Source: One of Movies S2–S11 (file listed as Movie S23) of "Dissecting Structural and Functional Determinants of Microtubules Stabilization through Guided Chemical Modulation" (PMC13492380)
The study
The authors make paclitaxel derivatives that stabilise microtubules and test how such drugs affect microtubule structure, motor-driven transport and Tau binding.

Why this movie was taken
It belongs to the intracellular transport assay in living, non-differentiated human SH-SY5Y neuroblastoma cells. Cells were loaded with a Cy5-labelled peptide (probably the red spots) that binds either dynein light chain LC8 (Cy5-DBP, retrograde transport) or kinesin-1 light chain KLC1 (Cy5-KBP, anterograde transport). Cells received DMSO vehicle, paclitaxel, Flutax-2, compound 1a or compound 1b for about 1 to 2.5 h including imaging. Probe and treatment here are not known. The grey background is probably a transmitted-light image. Single panel, confocal, two-layer z-stacks about every 1.8 s for 3 min; printed clock 00:00 to 02:59 (apparently min:s). Scale bar 10 µm.

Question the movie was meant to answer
How do the labelled particles move inside the cells over three minutes, and how far and how fast?

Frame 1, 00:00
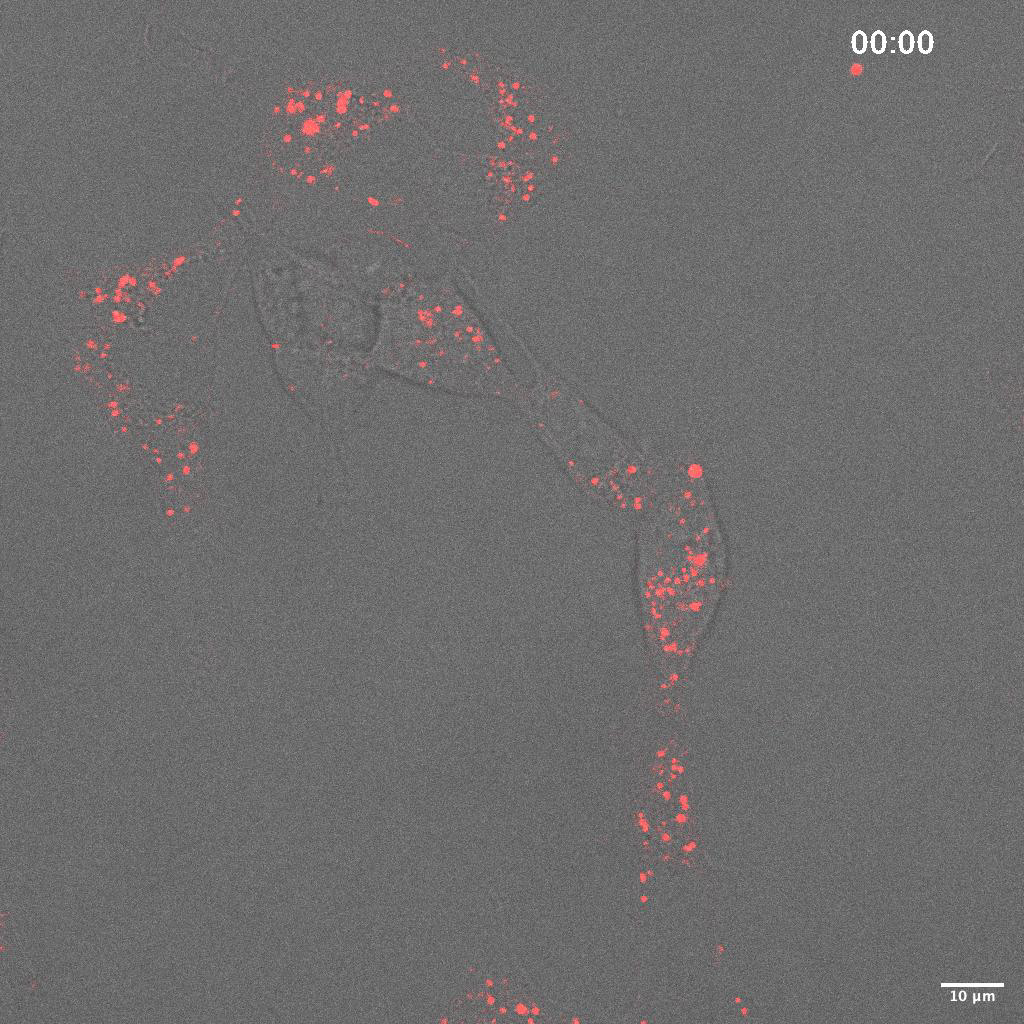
These SH-SY5Y neuroblastoma cells move cargo along microtubules, on which kinesin-1 generally walks toward plus ends at the periphery and dynein toward minus ends, often near the nucleus. In mature axons this polarity makes kinesin traffic outward and dynein traffic inward, but young processes can hold microtubules of mixed polarity, as in early fly axons (PMC4739764), so direction alone may not identify the motor. The experiment asks whether a microtubule-stabilising drug changes how far and how fast the labelled particles travel. The order of the paper's files suggests that this is the LC8-binding probe Cy5-DBP in cells given compound 1a, but that is an inference. LC8 also has more than 100 known partners besides dynein (PMC9481538), so even this probe need not mark an active motor.

At the start, the cells already hold the peptide in many discrete particles rather than a uniform cytosolic pool. Most are around a micrometre across and a few reach about two, far larger than a single motor, so they are probably vesicles, perhaps endosomes that took up the peptide, or clusters. In several cells they flank particle-poor regions, probably nuclei. The elongated cell at the end of the chain packs them into its body, and more occupy a narrow extension beyond it, where traffic should be easiest to follow. One frame cannot show which particles are moving.

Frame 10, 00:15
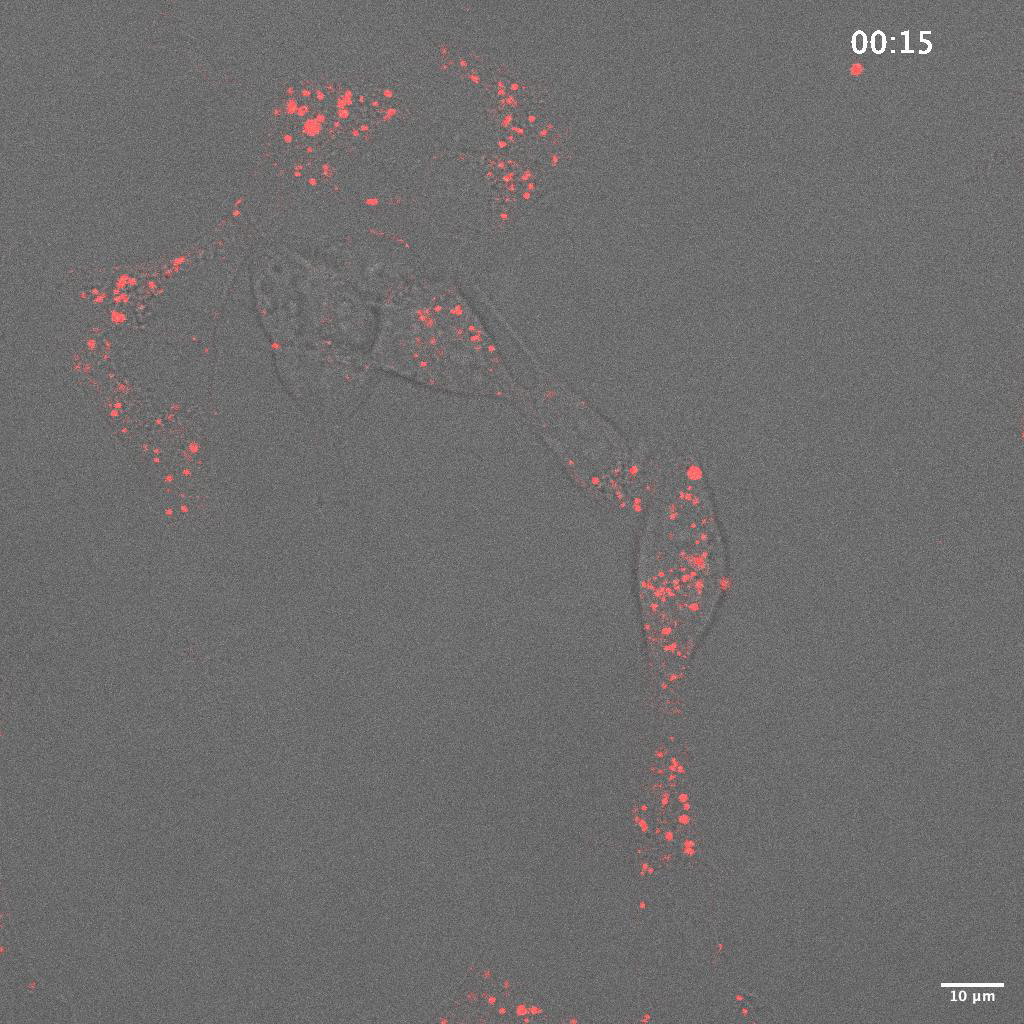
Over these 15 s the cells hold most of their cargo nearly in place: the largest particles and clusters, in the elongated cell and its neighbours, shift by only a fraction of a micrometre. They may be tethered, crowded or pulled by opposing motors; full-looking organelles such as late endosomes often pause this way in other cells.

Beyond the elongated cell, a few particles do shift. The outermost one moves about 1 µm farther out, mostly in the first half, while the pair behind it draws back toward the body by a similar distance. Because they separate while nearby particles barely move, drift of the whole cell cannot explain it. Net speeds near 0.07 µm/s are well below typical motor runs (roughly 0.5–1 µm/s), so these are probably short or interrupted runs, though passive jostling remains possible.

My earlier "narrow extension" needs caution: its particles spread about 8 µm wide past a sparse gap, so it could be a broad process or another cell.

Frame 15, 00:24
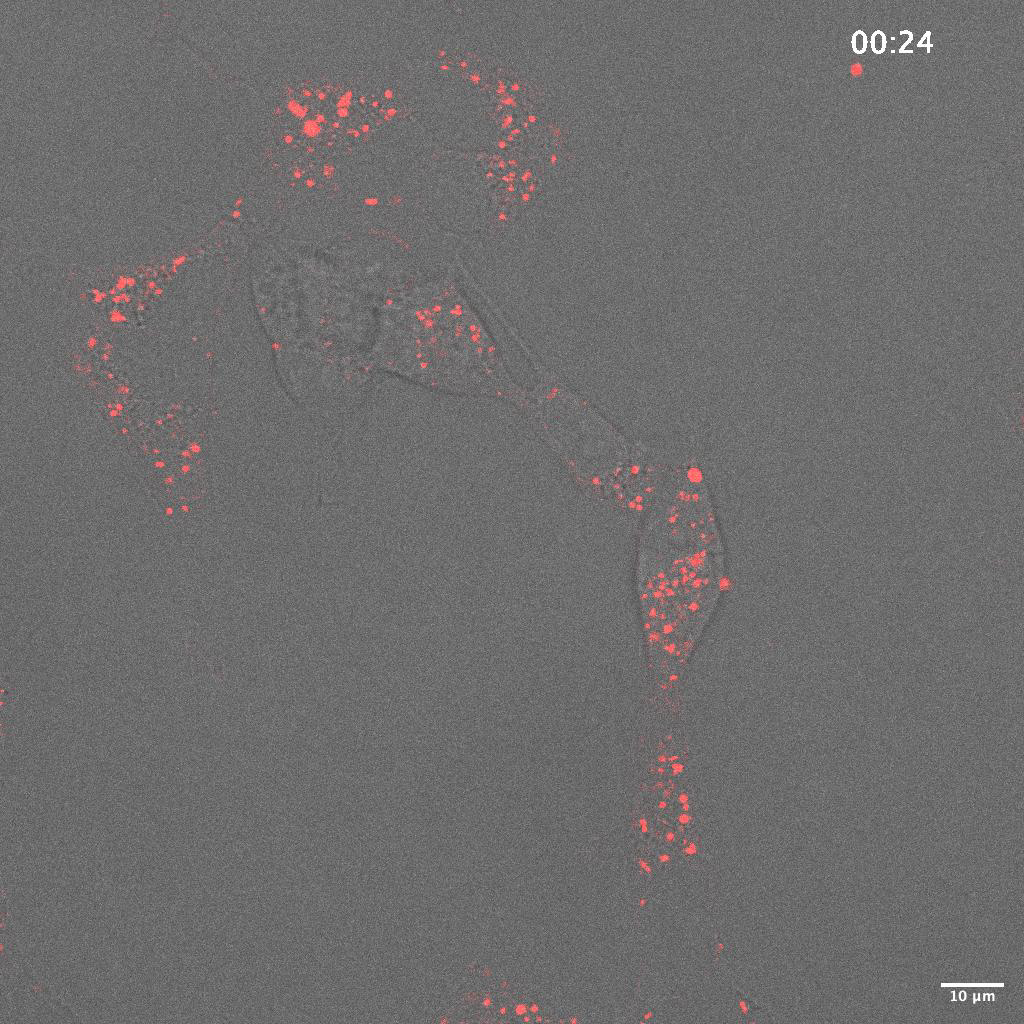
The cells still keep most of their cargo local, and the earlier outward step has not become a sustained run. Beyond the elongated cell, the outermost particle stops advancing and slips back about 0.5 µm at the end of the interval, while the particles just behind it edge less than that toward the body. Reversal within seconds fits opposing motors or a briefly tethered organelle, but also passive jostling, so this weakens the case for directed transport there. One particle 2–3 µm inward of that pair becomes much brighter. It was already there, dimmer and within about 1 µm, at the start of the interval, so it did not run in from the pair. It probably rose into the imaged layer.

Inside the elongated cell, small neighbours in the crowded cluster rearrange while the large particles at its tip and side stay put, which suggests local confinement and perhaps stronger anchoring of the larger cargo. Particles that brighten or fade need not have travelled.

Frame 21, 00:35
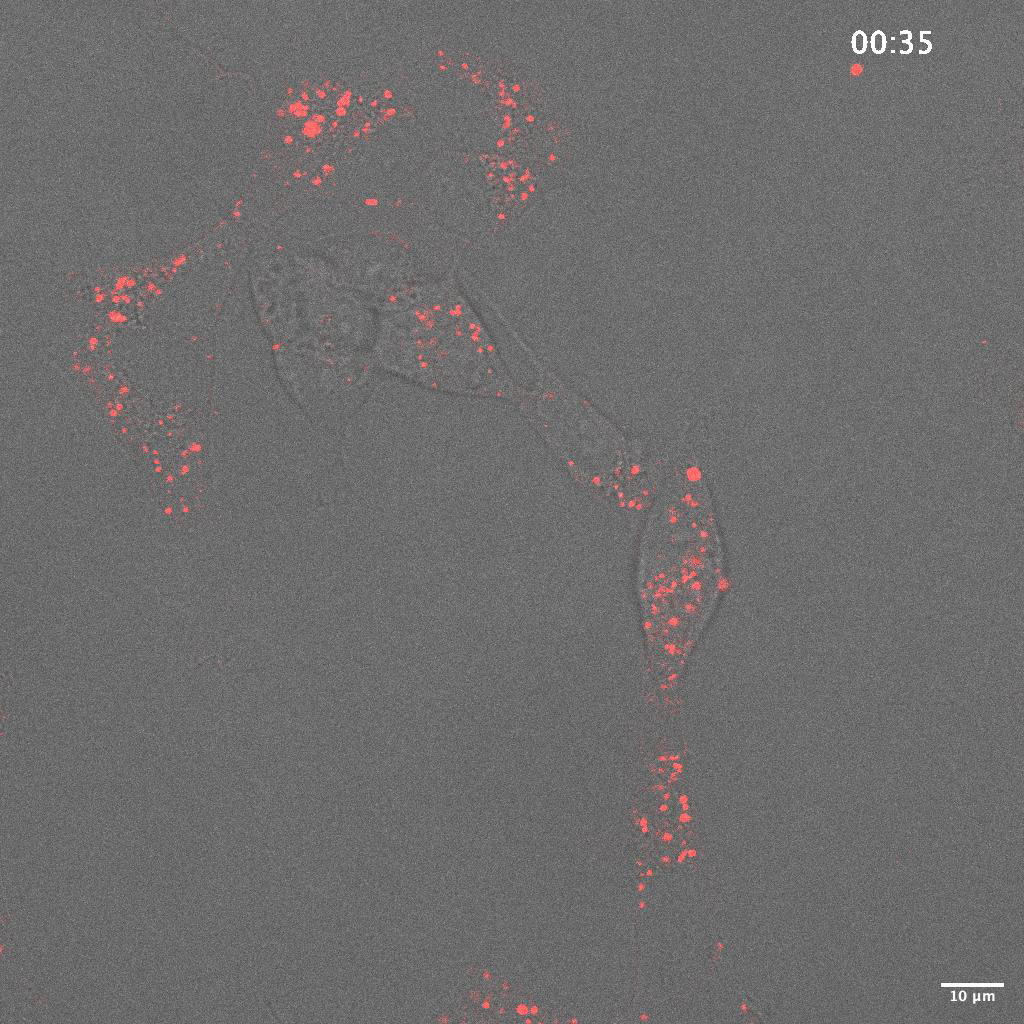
Cargo beyond the elongated cell now makes what looks like a motor-driven run. Through about 00:31 two particles lie side by side, hard to separate. One of them then moves outward by about 2.6 µm by 00:35, while its partner stays within about a micrometre. That is close to 0.7 µm/s, within the usual range for kinesin or dynein, and fast, straight travel after a pause is hard to explain by jostling. This strengthens the case for directed transport here, which the last note had weakened. The two had been separate spots less than 1 µm apart for most of the preceding half minute, so one vesicle left its neighbour, rather than one carrier dividing. Outward travel hints at kinesin but does not prove it, because microtubule polarity here is unknown.

The outermost particle, only a few micrometres ahead, shifts by barely 0.5 µm, so motors seem to engage on individual particles. Elsewhere, large particles again hold position, while the elongated cell's crowded cluster reshuffles locally.

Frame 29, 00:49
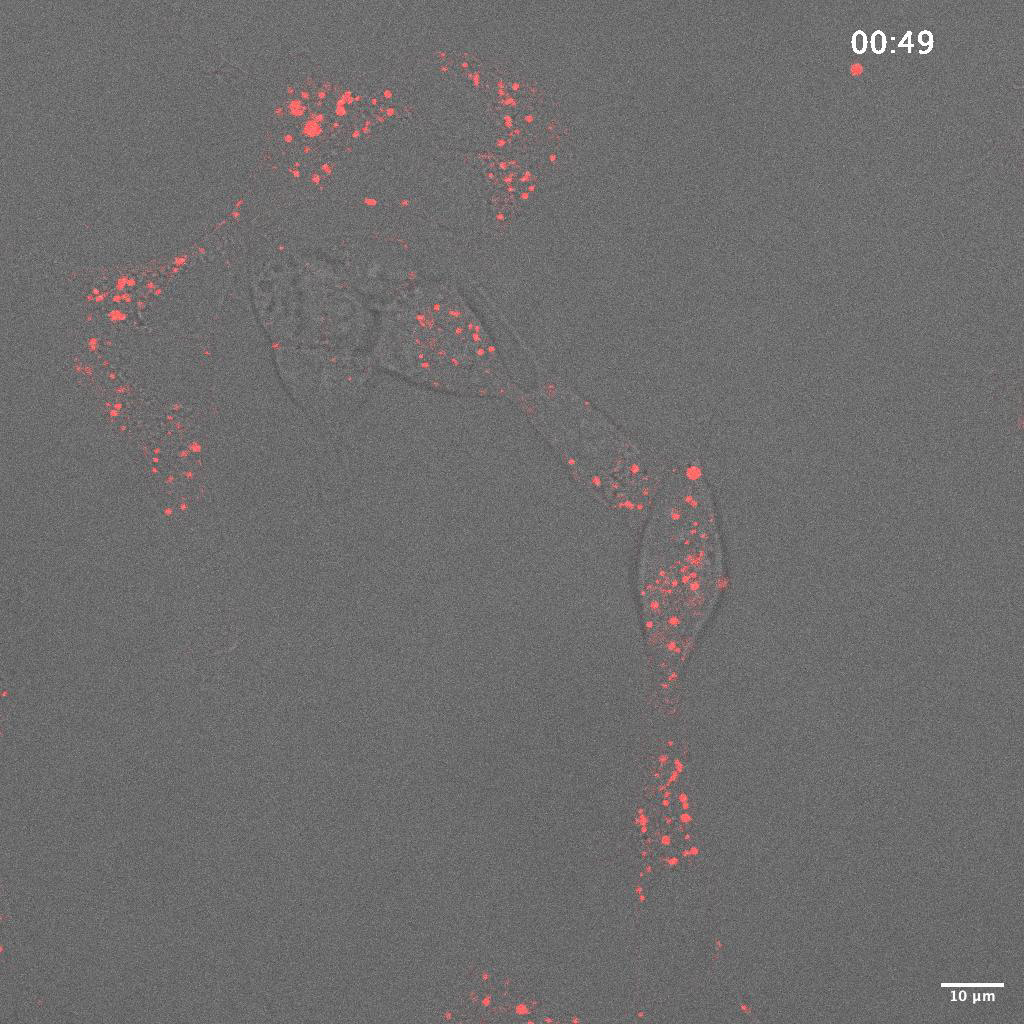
The run beyond the elongated cell has ended. The particle that travelled about 3 µm outward now advances only about 0.5 µm in 14 s, while the outermost one slips roughly 1 µm back toward it. The gap between them shrinks from nearly 3 µm to about 1 µm, mostly by about 00:42, and then stays closed. This run-then-stall pattern is what motors produce when they detach or when opposing motors balance, although an obstacle or tether at the narrow end could also stop them. Their opposite shifts cannot come from whole-cell drift.

At the body-facing edge of the same group, a small particle appears about 2 µm inward by around 00:40 and remains there. It may have been carried inward or simply come into focus.

The large particles at the elongated cell's tip and side hold position, while smaller ones in its body rearrange without a run I can follow. Long runs so far look brief and rare, but this says nothing yet about a drug effect.

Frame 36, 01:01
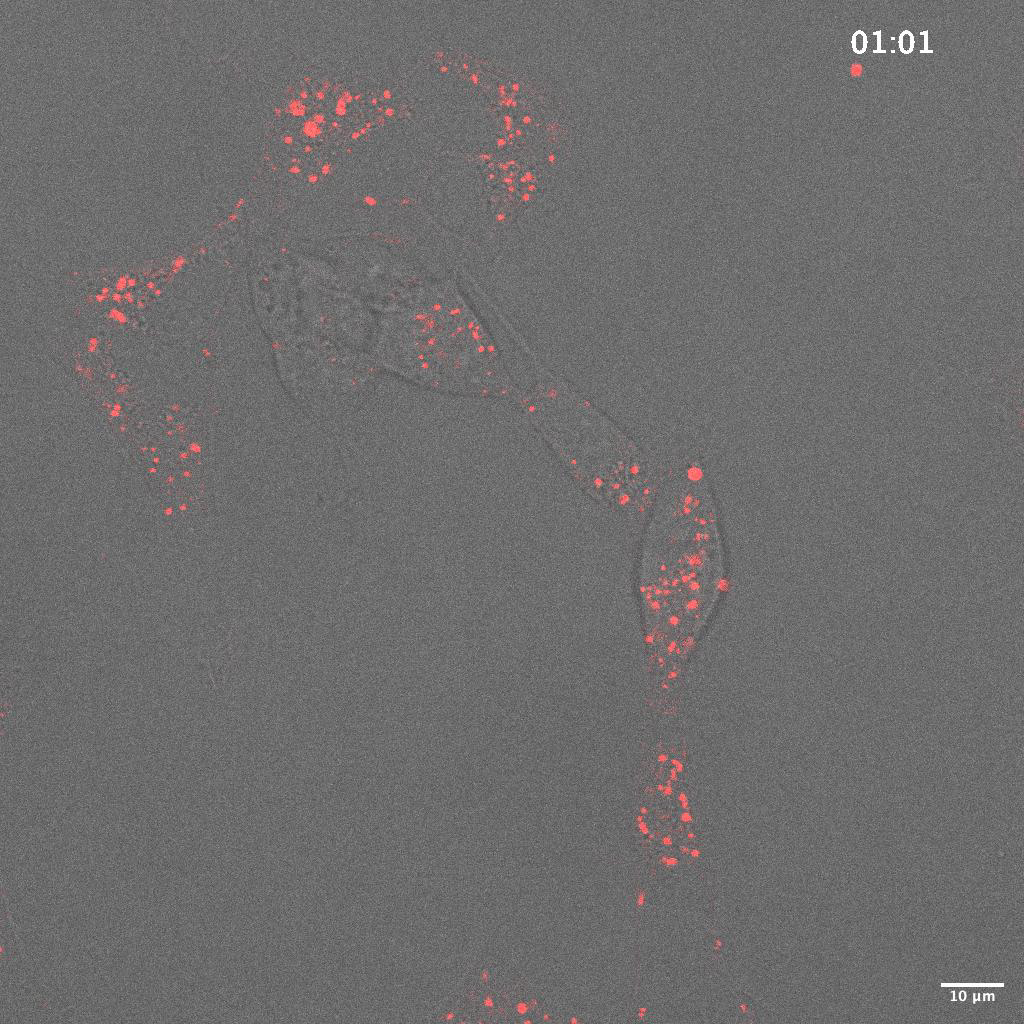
Cargo at the far narrow end now converges instead of moving on. The particle that ran outward earlier and the outermost one ahead of it were roughly 1 µm apart, and between about 00:52 and 00:58 they close up into one elongated spot that stays within about half a micrometre until 01:01. The two are probably docked or overlapping in projection. Fusion, as between late endosomes in other cells, is possible but cannot be resolved here. Their shared halt favours a local stopping place, such as a tether or microtubule end, over independent motor failure.

At the body-facing edge, the small particle I described as remaining fades by about 01:00, so its apparent inward arrival may have been only a focus change.

The elongated cell makes a clear run of its own. A particle along one side, still until about 00:51, travels about 3.7 µm toward the narrow end by 00:56, near 0.7 µm/s, and then slips about 1.3 µm back. Its steady brightness and unbroken path make this one organelle, probably pulled by a motor and then released or pulled by an opposing one. The large tip and side particles again stay put, consistent with anchoring.

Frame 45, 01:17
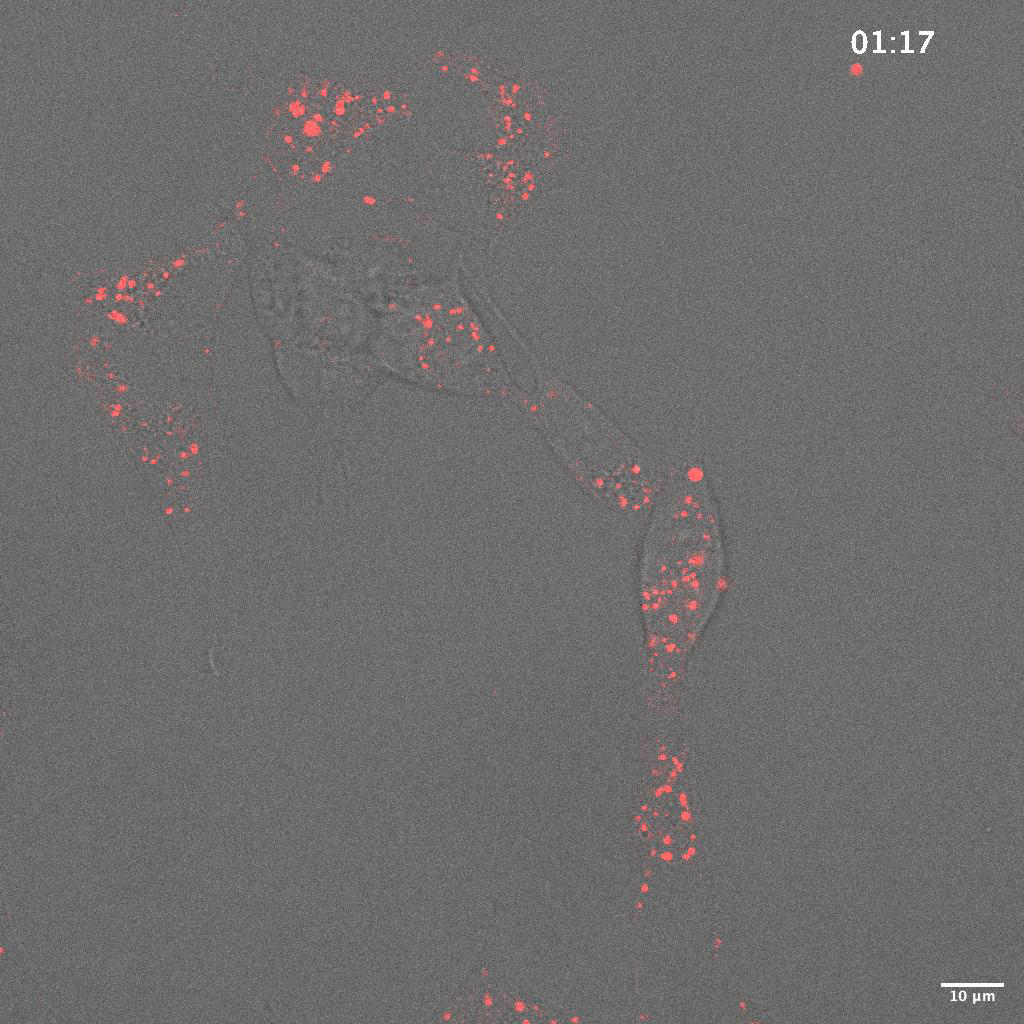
The cargo paused together at the far narrow end comes apart almost at once, so the two particles were docked or overlapping and had probably not fused; a new fission is possible but less simple. Between about 01:01 and 01:05 they move in opposite directions: one goes about 2.3 µm farther out while its partner goes about 1.4 µm toward the body. The partner then swings back out by up to 1.8 µm by 01:08, and moves inward again by about 2 µm by 01:14. The outer particle waits until about 01:14 and slips back about 1.5 µm by 01:17. Steps of 0.4–0.7 µm/s with reversals suggest that opposing motors, or microtubules of mixed polarity, serve this site. Purified dynein and kinesin-3 sharing a vesicle are enough to give runs, pauses and reversals (PMC10662051). The stopping place I favoured therefore acts as a temporary pause, not a dead end.

A third particle appears by about 01:10 between this pair and the main group, leaving a line of three along what is probably one narrow process. It may have left the group or come into focus. Beside it, another small particle starts inward into the group, covering nearly 2 µm by 01:17.

In the elongated cell, the large tip and side particles remain anchored while smaller cargo shuffles locally.

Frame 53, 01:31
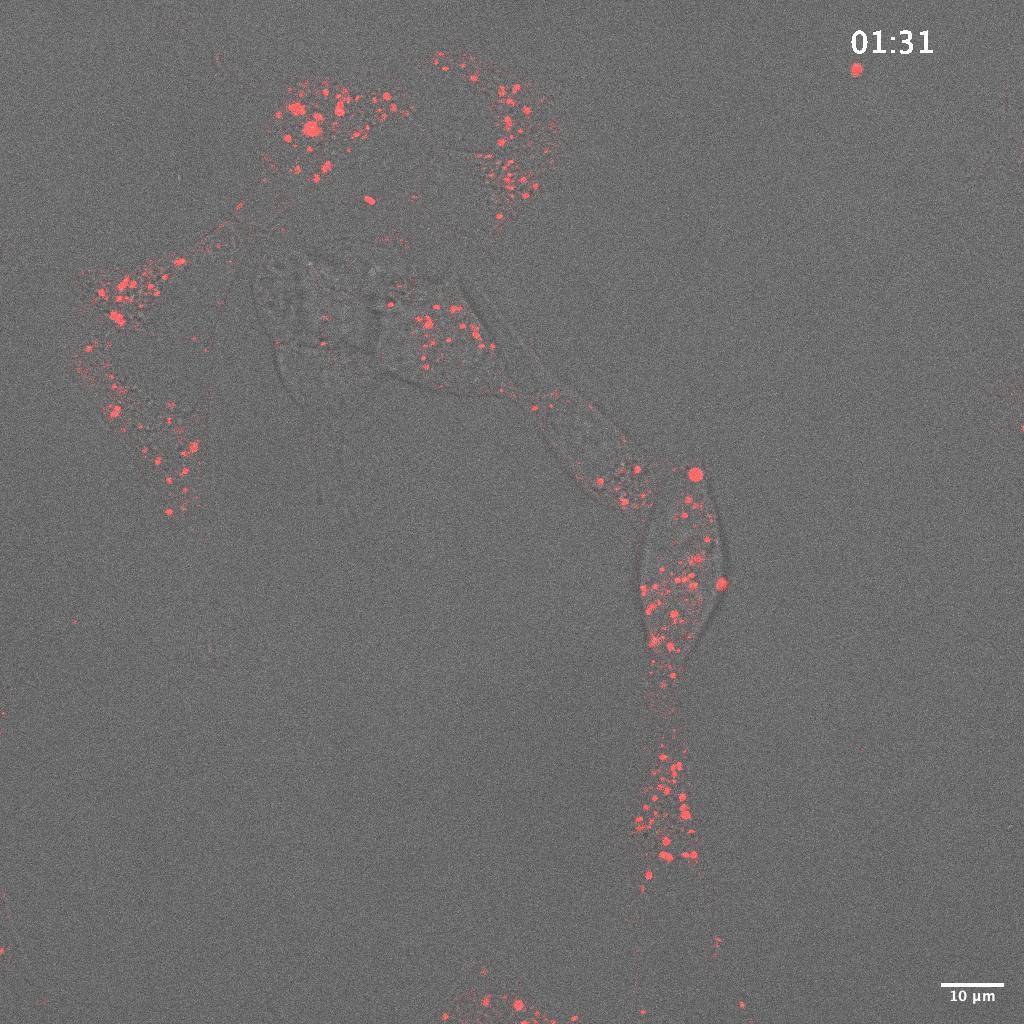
The clearest run so far carries cargo inward through the main group. The small particle that had started inward pauses near 01:17, then travels almost 4 µm toward the body by about 01:24, near 0.55 µm/s, while its larger neighbours stay put. With its first steps that makes over 5 µm, and its continuous path rules out focus as the cause. Inward travel would suit dynein if plus ends lie at the tip, but that remains a guess.

In the narrow far process, cargo repeats its pause-and-release cycle. The outermost, dimmer particle moves about 2 µm inward and closes up with the brighter one within about 2 s. They then look like a single spot until about 01:26. By 01:31 they are clearly separate, and the brighter one, judged by intensity, has moved about 2 µm farther inward, while the dimmer one stays at the meeting point. A second close meeting followed by separation further weakens fusion.

The third particle dims around 01:20 but is visible again by 01:24 in the same place, so it had been held there. The brighter particle's step brings it onto that spot, where the two are no longer told apart, probably docked or overlapping.

The elongated cell's tip and side particles stay in place, although the side one brightens strongly after about 01:24, perhaps through focus.

